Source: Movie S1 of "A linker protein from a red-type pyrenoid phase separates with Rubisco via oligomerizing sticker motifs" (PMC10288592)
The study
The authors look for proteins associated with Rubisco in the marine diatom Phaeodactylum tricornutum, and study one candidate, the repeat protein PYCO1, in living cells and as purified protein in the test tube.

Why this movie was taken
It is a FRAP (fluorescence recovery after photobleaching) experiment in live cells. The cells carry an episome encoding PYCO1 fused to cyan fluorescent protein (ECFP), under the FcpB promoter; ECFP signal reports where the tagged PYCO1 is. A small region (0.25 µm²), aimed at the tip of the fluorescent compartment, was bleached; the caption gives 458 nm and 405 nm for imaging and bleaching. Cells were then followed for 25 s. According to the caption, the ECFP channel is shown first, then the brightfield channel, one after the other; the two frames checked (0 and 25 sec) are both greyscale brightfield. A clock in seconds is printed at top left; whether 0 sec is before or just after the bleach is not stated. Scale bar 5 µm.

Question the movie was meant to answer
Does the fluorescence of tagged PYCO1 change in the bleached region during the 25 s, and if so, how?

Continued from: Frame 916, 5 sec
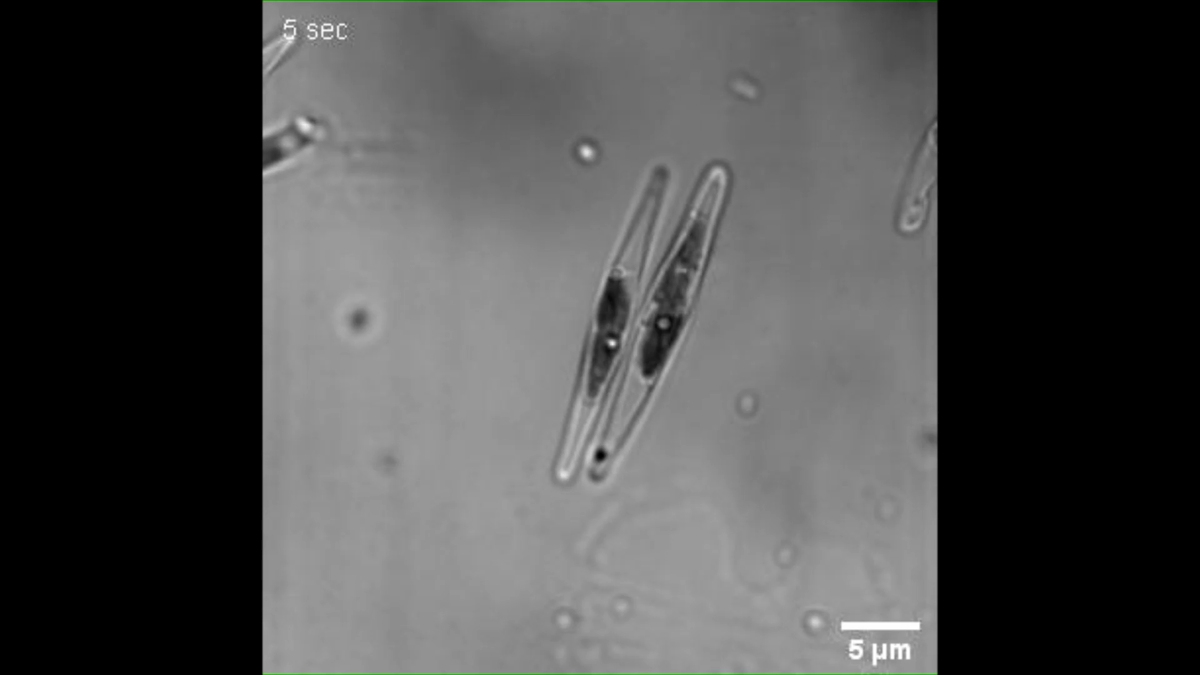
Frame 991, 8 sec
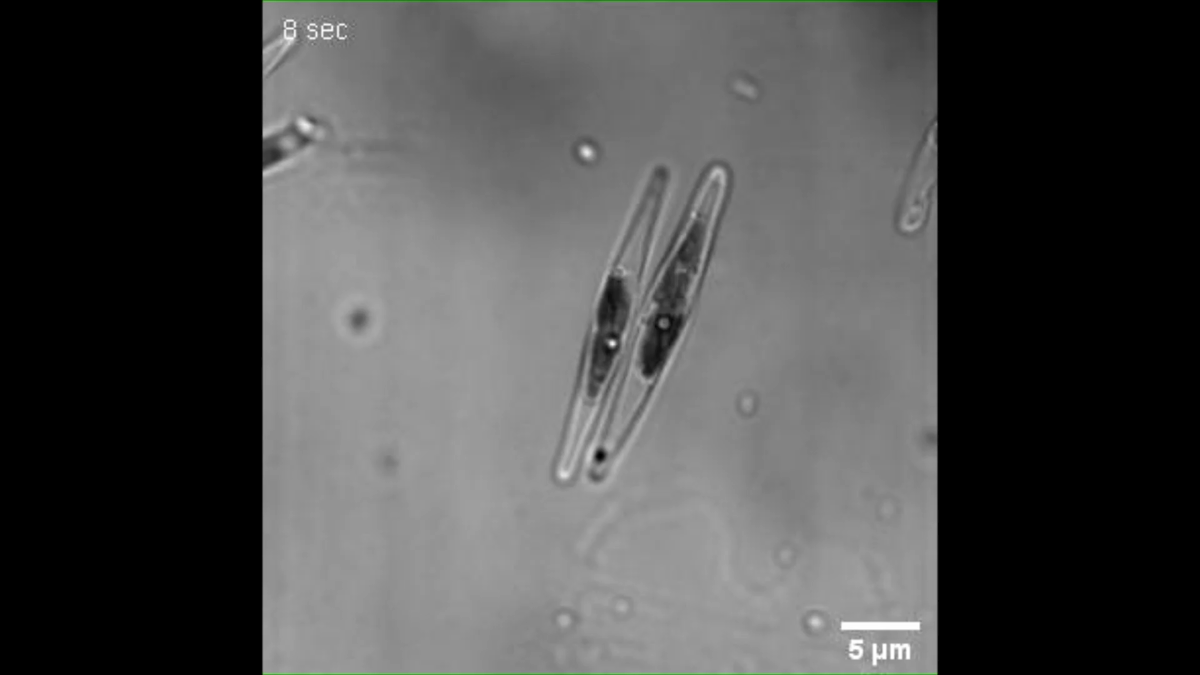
The larger cell's plastid loses part of its pale patch between 5 and 8 sec: the contrast falls to a little under two-thirds of its first value, and the patch looks softer. A fixed marker on the image would not fade, and pigment destroyed for good should not return. Some of the patch was therefore probably reversible, such as swelling or altered light scattering of the struck thylakoids, although nearby material shifting into the light path would look similar. Both cells otherwise keep the same internal arrangement, and the small bodies at the plastid margins show no large net displacement.

PYCO1 does not follow that change. In the ECFP record the spot is still at about a quarter of its original brightness nearly six seconds after the pulse. In the green alga *Chlamydomonas*, the Rubisco matrix mixes internally within about 20 seconds (PMC10473226), and the linker EPYC1 recovers in reconstituted droplets with a half-time near 10 seconds (PMC6265248). Similarly fast exchange across so small a spot should have been visible by now.

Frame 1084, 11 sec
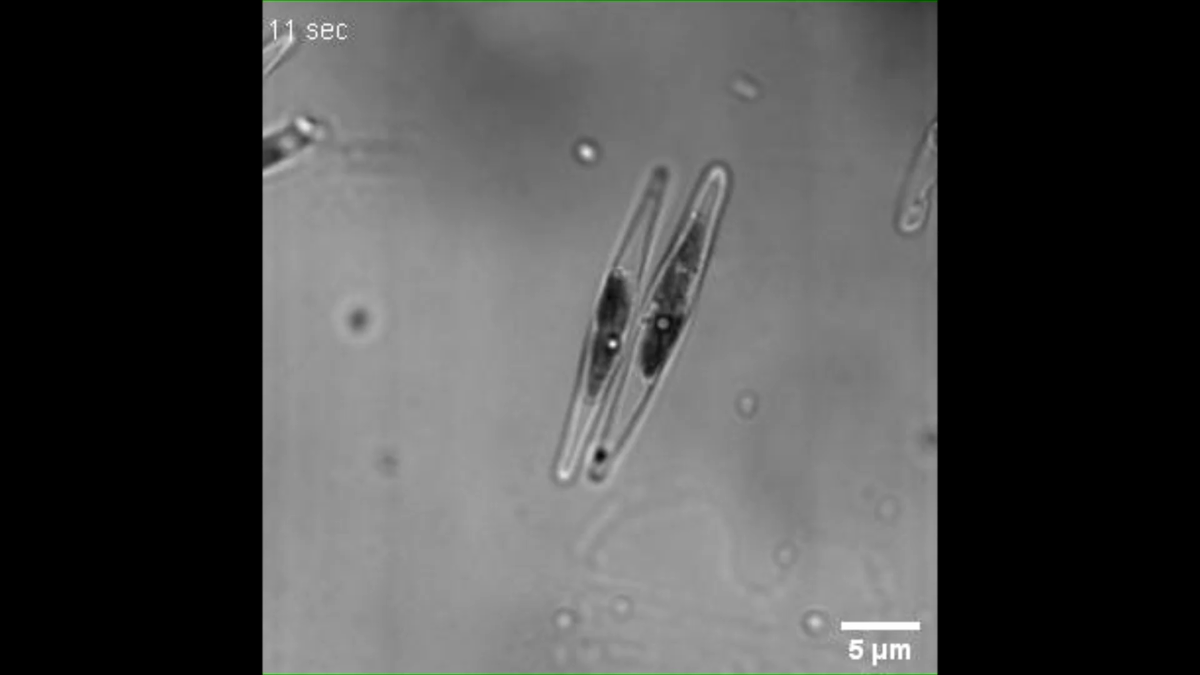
Both cells keep their plastids in place from 8 to 11 sec, with no visible swelling, rounding or retraction. That is a better sign of survival than the steady cell outlines, since the wall could hold its shape for a while even if the membrane inside failed. A plastid whose envelope had ruptured would probably swell or lose its sharp edge, so the pulse seems not to have caused gross osmotic injury, though subtler photodamage would not show.

The softened patch at the bleach site holds at a little under two-thirds of its first contrast, so the relaxation seen before 8 sec has nearly stopped. The remainder fits pigment that was destroyed and has not been replaced. Small bodies beside that plastid differ slightly in appearance but make no clear net movement; slight jostling or focus change would account for this.

In the ECFP record the PYCO1 spot also stays dark, at about a quarter of its original signal, with a sharp boundary against the bright rod.

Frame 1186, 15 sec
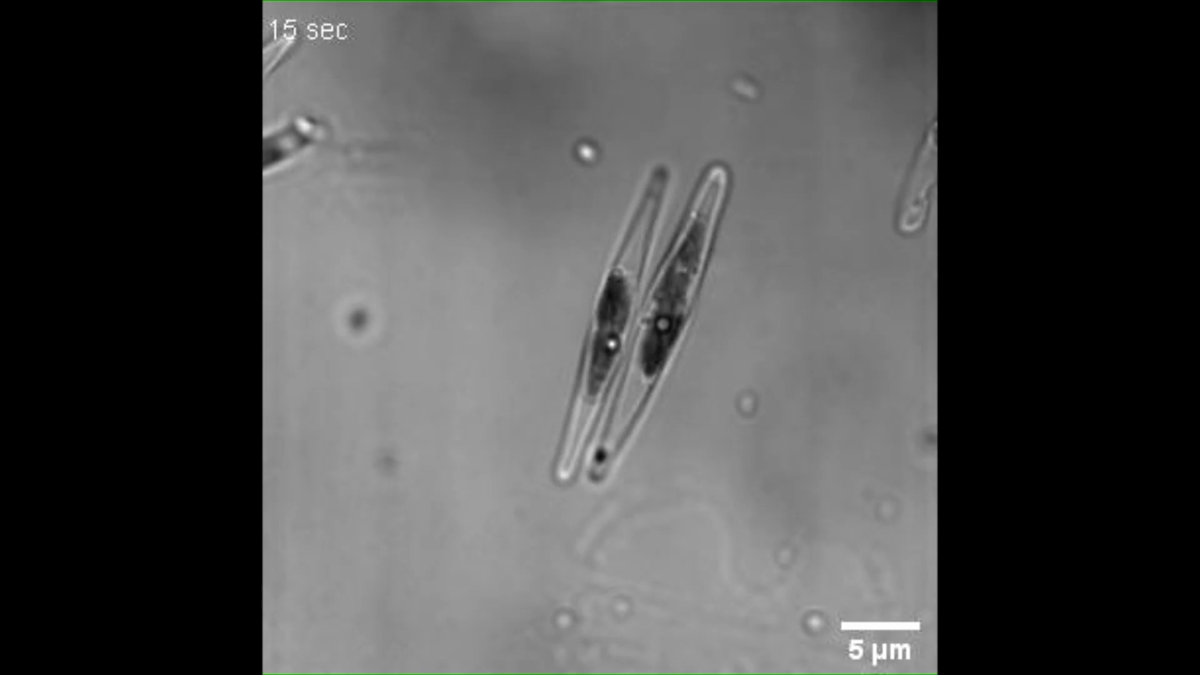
Neither cell visibly changes from 11 to 15 sec. The plastids, presumed lipid droplets and dense arm-tip granule hold their places, and the small bodies beside the larger cell's plastid show no net movement. The faded patch at the bleach site stays at about the same contrast.

In the ECFP record the PYCO1 spot is still near a quarter of its original brightness, about 12 seconds after the pulse. New protein could not have helped: PYCO1-ECFP is encoded on an episome, so it would be made outside the plastid and imported across the four membranes that surround diatom plastids, and new ECFP generally needs many minutes to become fluorescent. Any return would have to come from existing unbleached PYCO1, dimming the rest of the rod. The rest of the rod has dimmed by about a tenth and the untouched smaller cell's rod by about a twentieth, so most of that loss is probably slow bleaching by the imaging light rather than protein moving into the spot.

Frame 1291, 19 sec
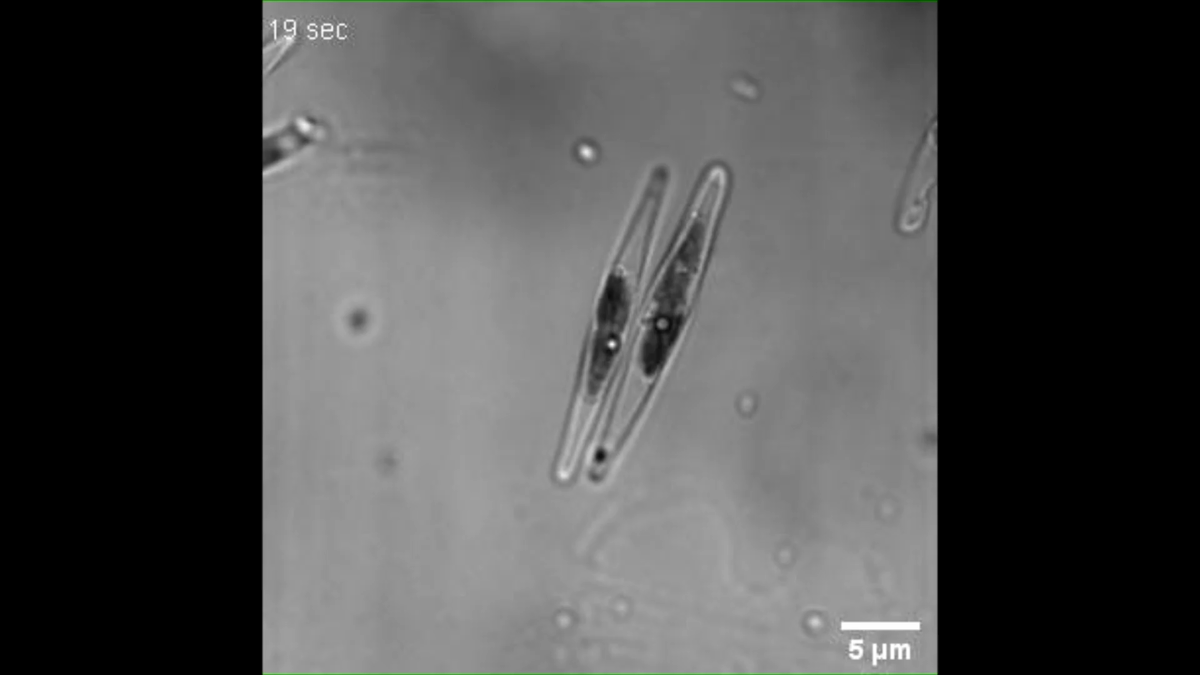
Neither cell visibly moves from 15 to 19 sec: the plastids, presumed lipid droplets and dense arm-tip granule hold their places, and the small bodies around the plastids make no net movement. The patch in the larger cell's plastid continues to fade slowly, to a little over half its first contrast, about 16 seconds after the pulse.

The droplets add one useful check. They bend light strongly, so their bright centres and dark rims should change if the cells moved far up or down, yet each nearly keeps its own pattern here. The plastids are therefore probably steady in depth as well as sideways.

That matters because the ECFP record shows the spot still at about a quarter of its original signal. A rod that had tilted or sunk out of focus would dim along much of its length; instead the dark gap stays sharp between the bright rod and the surviving tip stub. PYCO1 itself is staying put.

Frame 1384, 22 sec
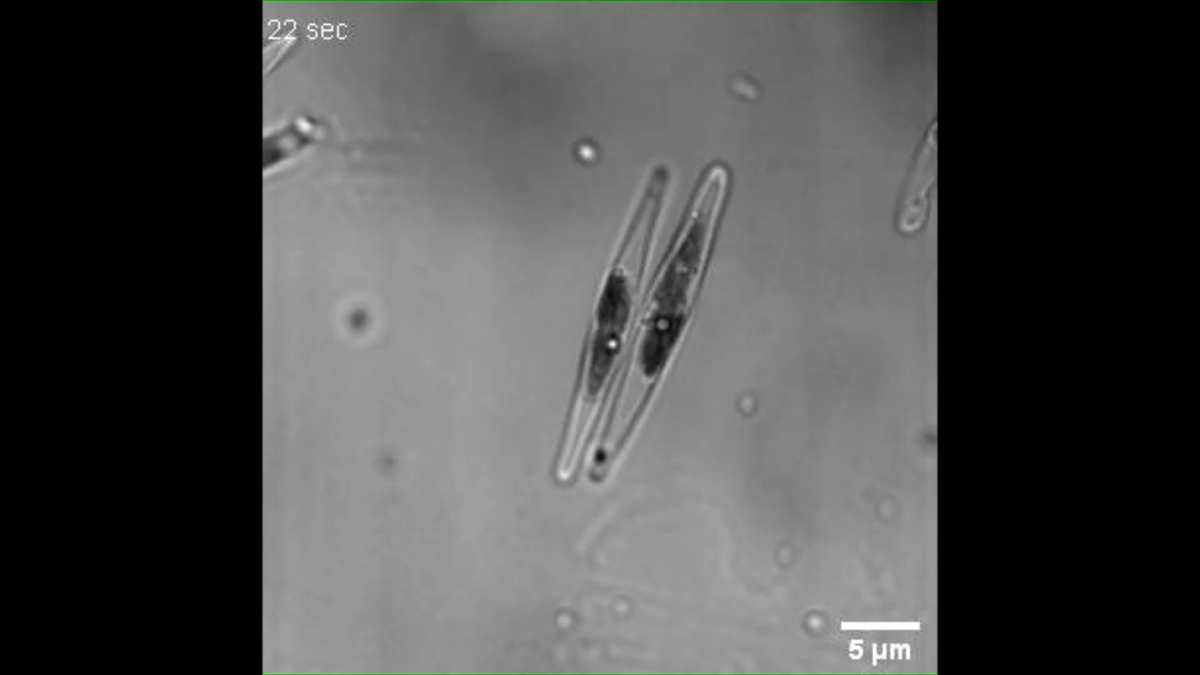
Neither cell visibly changes from 19 to 22 sec. The plastids, presumed lipid droplets and dense arm-tip granule hold their places, and the small bodies beside the larger cell's plastid show only slight differences without net movement. The patch at the bleach site remains at about half its first contrast. The smaller cell, exposed to the same imaging light, has developed no such patch, so general imaging damage is an unlikely cause.

Almost 20 seconds after the pulse, the ECFP record still shows the PYCO1 spot at little more than a quarter of its original brightness. That sets a useful scale. Diffusion along the rod at about 0.001 µm² per second, thousands of times slower than a typical free protein in cytoplasm, would already have narrowed the gap more than is seen. So most PYCO1 is either moving more slowly than that or tightly held, with at most a small mobile fraction.

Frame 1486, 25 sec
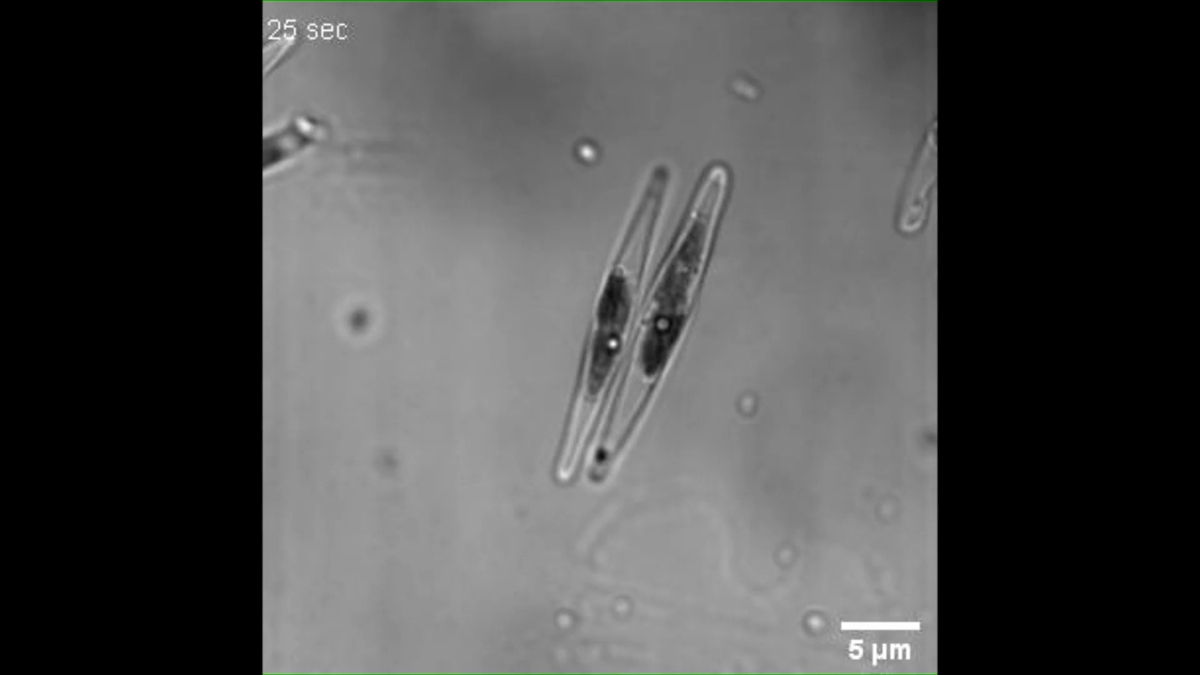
Neither cell visibly changes from 22 to 25 sec. The plastids, presumed lipid droplets and dense arm-tip granule hold their places to within about 0.1 µm, and the pale area in the larger cell's mottled plastid is down to about half its first contrast. The cells thus stay intact and still to the end, leaving drift an unlikely source of any sizeable ECFP change.

The PYCO1 spot ends nearly as dark as it began. In the ECFP record it is at about 27% of its original brightness, against 23% just after the pulse; correcting for imaging bleaching, less than a tenth of the lost signal has returned in about 22 seconds. The stub beyond the spot, starting dimmer than the main rod, has not been refilled from it. PYCO1 therefore behaves as a nearly fixed scaffold over this time, held by strong or numerous contacts, though slower exchange over minutes is not excluded. Light damage is another possibility: chlorophyll absorbs strongly at 405 nm and could generate singlet oxygen that crosslinks proteins at the struck site, making PYCO1 there look less mobile than it normally is.

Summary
In *P. tricornutum*, Rubisco is known to be concentrated in a plastid pyrenoid supplied with CO2. PYCO1 is a candidate Rubisco partner, and FRAP asks whether its molecules exchange within their compartment. The movie shows the same 25 seconds twice, first as ECFP and then as brightfield. Tagged PYCO1 fills one rod in each plastid, about 0.7 µm wide and 5 to 6.5 µm long, as expected for an elongate pyrenoid.

Between about 2.0 and 2.5 sec on the clock, the pulse struck the larger cell. A spot of about 0.3 µm² just inside one end of its PYCO1 rod fell to 23% of its brightness, and a pale patch appeared at the same site in brightfield. The spot then stayed dark to 25 sec. The brightfield patch faded to about 60% of its first contrast by 8 sec and to half by 25 sec. Both cells kept their outlines, plastids, presumed lipid droplets and dense arm-tip granule in place to within about 0.15 µm, and neither plastid swelled or ruptured.

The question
Does the fluorescence of tagged PYCO1 change in the bleached region? It drops sharply at the bleach and then barely recovers. The spot goes from 23% just after the pulse to about 27% at the end; corrected for imaging bleaching, less than a tenth of the lost signal returns in about 22 seconds. The surviving stub beyond the spot stays separate, and the boundary with the bright rod stays sharp. Most PYCO1 is therefore effectively immobile on this scale, probably slower than about 0.001 µm² per second. By comparison, the *Chlamydomonas* pyrenoid matrix mixes within about 20 seconds (PMC10473226).

The steady plastids make drift an unlikely cause, and the unbleached cell lost only about a tenth of its signal. The limits are one bleached cell, 22 seconds of recovery, a tagged and episomally expressed protein, and a pulse that visibly altered the plastid. Light-induced crosslinking could have lowered mobility at that spot. The movie does not show Rubisco, so it cannot say whether Rubisco is equally fixed.

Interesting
1. PYCO1 hardly exchanges inside the cell, yet in the paper's other movies purified PYCO1, alone or with Rubisco, forms droplets that fuse, and differently tagged PYCO1 in fused Rubisco droplets stays in separate halves for minutes. The compartment could be a very viscous liquid rather than a solid; that is a guess. Following the bleached rod for many minutes, and bleaching tagged Rubisco alongside, would test it.

2. The pulse left a pale patch exactly at the bleached spot, and the patch partly faded while PYCO1 did not recover. Lost pigment plus swollen thylakoids that partly relaxed would explain this; the coincidence is clear, the cause is not. Bleaching untagged cells while recording chlorophyll fluorescence, then electron microscopy, would test it, and lower bleach doses would show whether damage makes PYCO1 look immobile.

3. A small granule at the larger cell's plastid tip jumped about 0.4 µm before the bleach, crept another 0.2 to 0.3 µm by about 6 sec, then stayed, while a dense granule of about 0.7 µm near an arm tip shifted by only about 0.1 µm in 25 seconds. The first may be caged in thin cytoplasm, the second wedged or tethered, perhaps a polyphosphate store. Fast tracking with and without actin inhibitors, DAPI's polyphosphate emission and a vacuole membrane marker would help.

